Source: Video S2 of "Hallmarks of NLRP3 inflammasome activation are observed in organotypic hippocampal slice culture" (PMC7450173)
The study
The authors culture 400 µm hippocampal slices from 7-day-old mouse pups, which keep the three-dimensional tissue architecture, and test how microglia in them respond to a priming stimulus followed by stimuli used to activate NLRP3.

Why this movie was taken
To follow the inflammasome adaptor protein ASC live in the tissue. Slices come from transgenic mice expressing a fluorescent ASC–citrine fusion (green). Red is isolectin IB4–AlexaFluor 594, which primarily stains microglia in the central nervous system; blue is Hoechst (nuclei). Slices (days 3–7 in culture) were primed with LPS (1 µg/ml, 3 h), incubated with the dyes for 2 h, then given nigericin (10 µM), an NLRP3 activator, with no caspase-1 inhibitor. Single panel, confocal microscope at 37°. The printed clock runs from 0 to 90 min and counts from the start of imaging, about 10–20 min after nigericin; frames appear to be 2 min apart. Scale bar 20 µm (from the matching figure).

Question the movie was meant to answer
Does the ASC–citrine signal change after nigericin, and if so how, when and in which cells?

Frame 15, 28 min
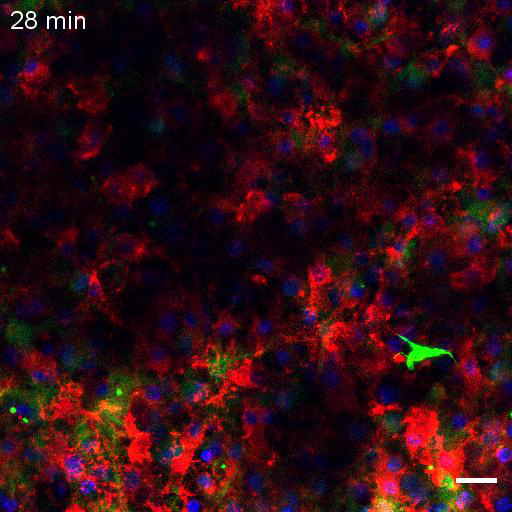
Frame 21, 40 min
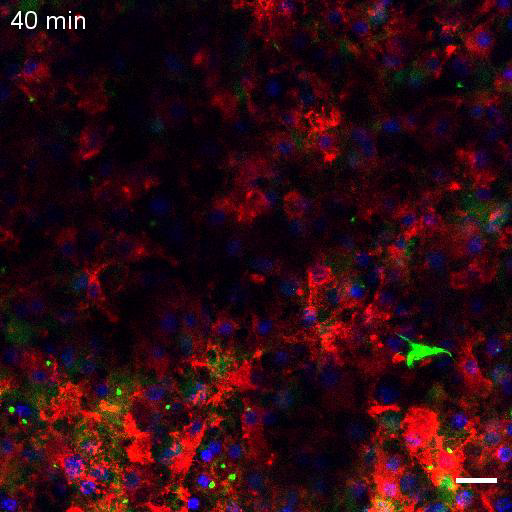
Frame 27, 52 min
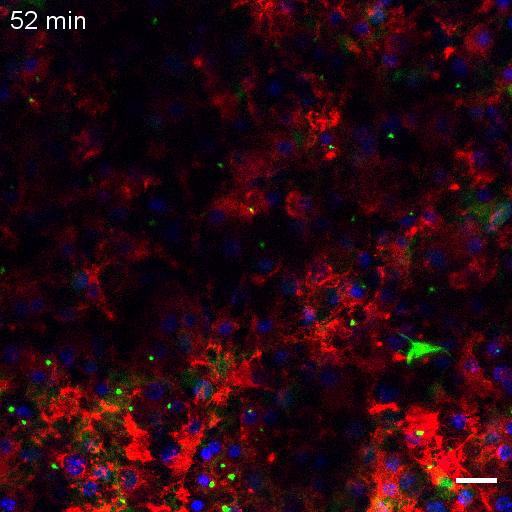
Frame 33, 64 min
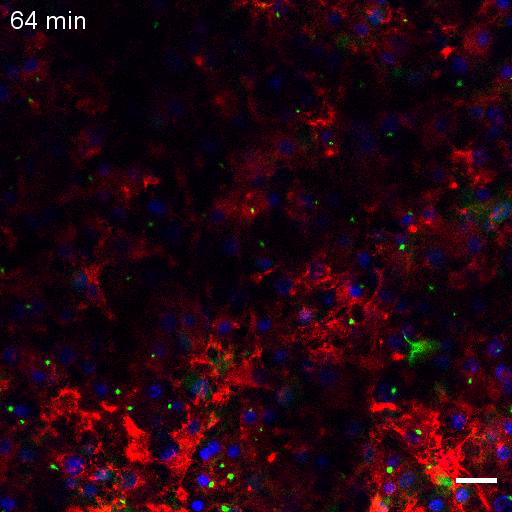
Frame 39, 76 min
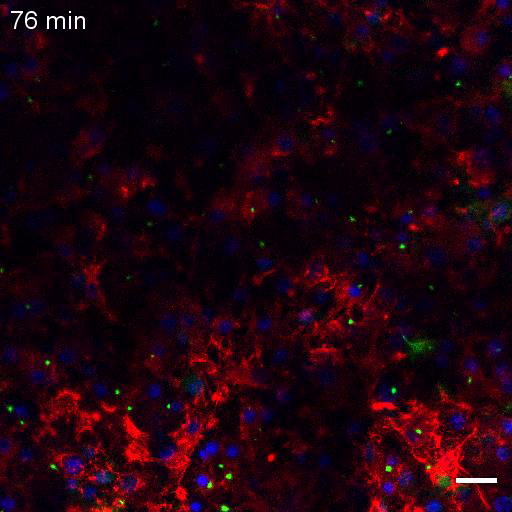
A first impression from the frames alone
ASC speck assembly comes before loss of the surrounding IB4 outline, within minutes, cell by cell in intact tissue. Seen: an ASC-citrine speck appears while the IB4 rim or filled outline is still present. The outline then breaks down over about 2-8 min, while speck and nucleus stay in place. The 78 min case is cleanest: the rim is present with the new speck, fades at 80-82 and is largely gone by 84. The notes measured IB4 steady before onset, then down about a fifth within 4 min against about 5% elsewhere. Known: in macrophages ASC specks activate caspase-1 and gasdermin D. Inference: microglia in the slice probably fail because they assembled, and the speck is left behind as a deposit. Rupture itself is not measured.

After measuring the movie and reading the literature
Microglia often fade minutes after forming inflammasome specks
In one movie of a living mouse brain slice, the microglial surface stain around 40 of 44 newly formed inflammasome specks fell below that of matched places, and in 22 of the 44 a clear step down followed the speck, typically 2 minutes later; this would fit the cell dying after the speck forms, which the movie does not test.

What this movie cannot test comes first: it has no death dye, no inhibitor arm and no untreated time-lapse, so neither rupture nor cause is shown. What it does show is an order of events.

In a nigericin-treated slice, IB4 stain around newly formed ASC specks falls soon after the speck appears. Of 44 dated specks, 40 lost more than matched positions did. The median ring kept 0.92 of its signal at onset, 0.79 at 2 min and 0.71 at 6 min, against 0.97, 0.95 and 0.92 elsewhere. A clear step could be timed in 29; it came after the speck in 22, in the same frame in 4 and before it in 3, while 15 could not be ordered. The five named cells all fall. At 50 min a speck lights up in a filled soma that breaks into granules from 54 min; at 78 min a speck appears beside an intact crescent that dims by a quarter in one frame.

Bleaching, drift and colour bleed do not reproduce this. Fake onset times give no drop, the zone is soma-sized, and bright specks are visible before IB4 falls. Compression darkens red within about 3 px of specks, so outer rings carry the argument.

Several results narrow the claim. Sharp IB4 loss also occurs without a counted speck: 33 of 106 patches were synchronous, against 12.6 by chance, leaving 73 unexplained. Sixteen specks lay at weakly stained sites, so the microglial statement rests on 28, of which 25 fell. Hoechst fell too in some named cells, so movement or swelling may contribute.

Pyroptosis is the likeliest explanation, because the paper reports gasdermin D cleavage by 30 min and MCC950-sensitive death in such slices. 'Failed because they assembled' is not established: a trigger shared within each cell would look the same, and specks are reported to be dispensable for macrophage pyroptosis.

The authors print the 50- and 56-min cells in Figure 2a and call the specks cell-associated, but do not follow the red channel. Speck first and lysis at 5-10 min is known in zebrafish skin. What is left as new is a counted, speck-aligned time course at IB4-positive sites in brain slice, from a single movie. Repeating it with propidium iodide and caspase-1 inhibition would settle the meaning.

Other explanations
1. Speck and IB4 loss are parallel results of nigericin and potassium loss (20%). For: no inhibitor arm; specks reported dispensable for gasdermin D cleavage and pyroptosis in macrophages (PMC4917984). Against a slice-wide trigger: loss follows each speck's own onset. A trigger shared within each cell predicts the same timing and cannot be excluded.
2. Swelling, retraction or movement in z rather than rupture (about 25% as the meaning of the fading; overlaps with pyroptosis). For: macrophages swell before lysis (PMC6294780); Hoechst falls in some named cells. Against: maximum projections per the figure legend; ring Hoechst follows control across all 44; steps of drift at most about 0.2 px in nearly all frames.
3. Bleaching, wash-out or slice-wide fading (<3%): real (mean red about 50 to 30) but removed by matched positions and fake onsets.
4. Compression or colour bleed (<3% for the ring): visible within about 3 px, but the drop reaches 14-18 px, comes after the speck is bright and spares blue.
5. Saturation hiding an earlier loss: possible in the 50-min cell (ring about 214 of 255), not in dimmer sites (14 of 15 at IB4 40-80).

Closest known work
Nearest: PMC10328535 (opened in passages), zebrafish skin in vivo. Same: speck first, cell shrinks within 30 s, most reach lysis 5-10 min after illumination, in intact tissue. Different: epithelium, optogenetic ASC, membrane-impermeable dye as death readout. Left as new: the minutes-scale order for a native stimulus at IB4-positive sites in mouse brain slice, counted over 44 specks in one movie, without a death readout.
PMC7450173 (source, opened): same movie; specks and population pyroptosis, two of these cells printed, no alignment.
PMC6294780 (passages): macrophage swelling about 13 min before rupture; not aligned to specks in passages read.
PMC9174887 (passages): live nigericin-treated THP-1 ASC-GFP specks with PI; cell line.
PMC4917984 (passages): specks dispensable for pyroptosis; limits the causal claim.
PMC13139490 (passages): nigericin speck lifetimes in THP-1.
PMC5682879, PMC11310477, passages: no speck-aligned microglial timing found. PMC5584180 not available.
Searches returned only the source as close.

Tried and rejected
Slice-wide fading, drift, colour bleed and earlier fading at speck sites were tested and do not explain the drop. Pre-onset check in the inner 0-6 px: no early loss; bright specks (n = 17) if anything rose slightly before onset (p = 0.035), all 44 p = 0.07. That inner measure was dropped as main evidence because compression darkens red beside specks; in it 36 of 44 were below matched median. Soluble-citrine loss at onset: not usable, inner ring contaminated by the speck and green fades everywhere. Hoechst brightening after the speck: not found (0.92). IB4 loss exclusive to speck sites: rejected, 33 of 106 patches synchronous against 12.6 by permuting onset times; strongest 20 patches 7 against 2.6, strongest 40 19 against 7.0. Loss 3-8 frames before a nearby speck: 2 of 106.

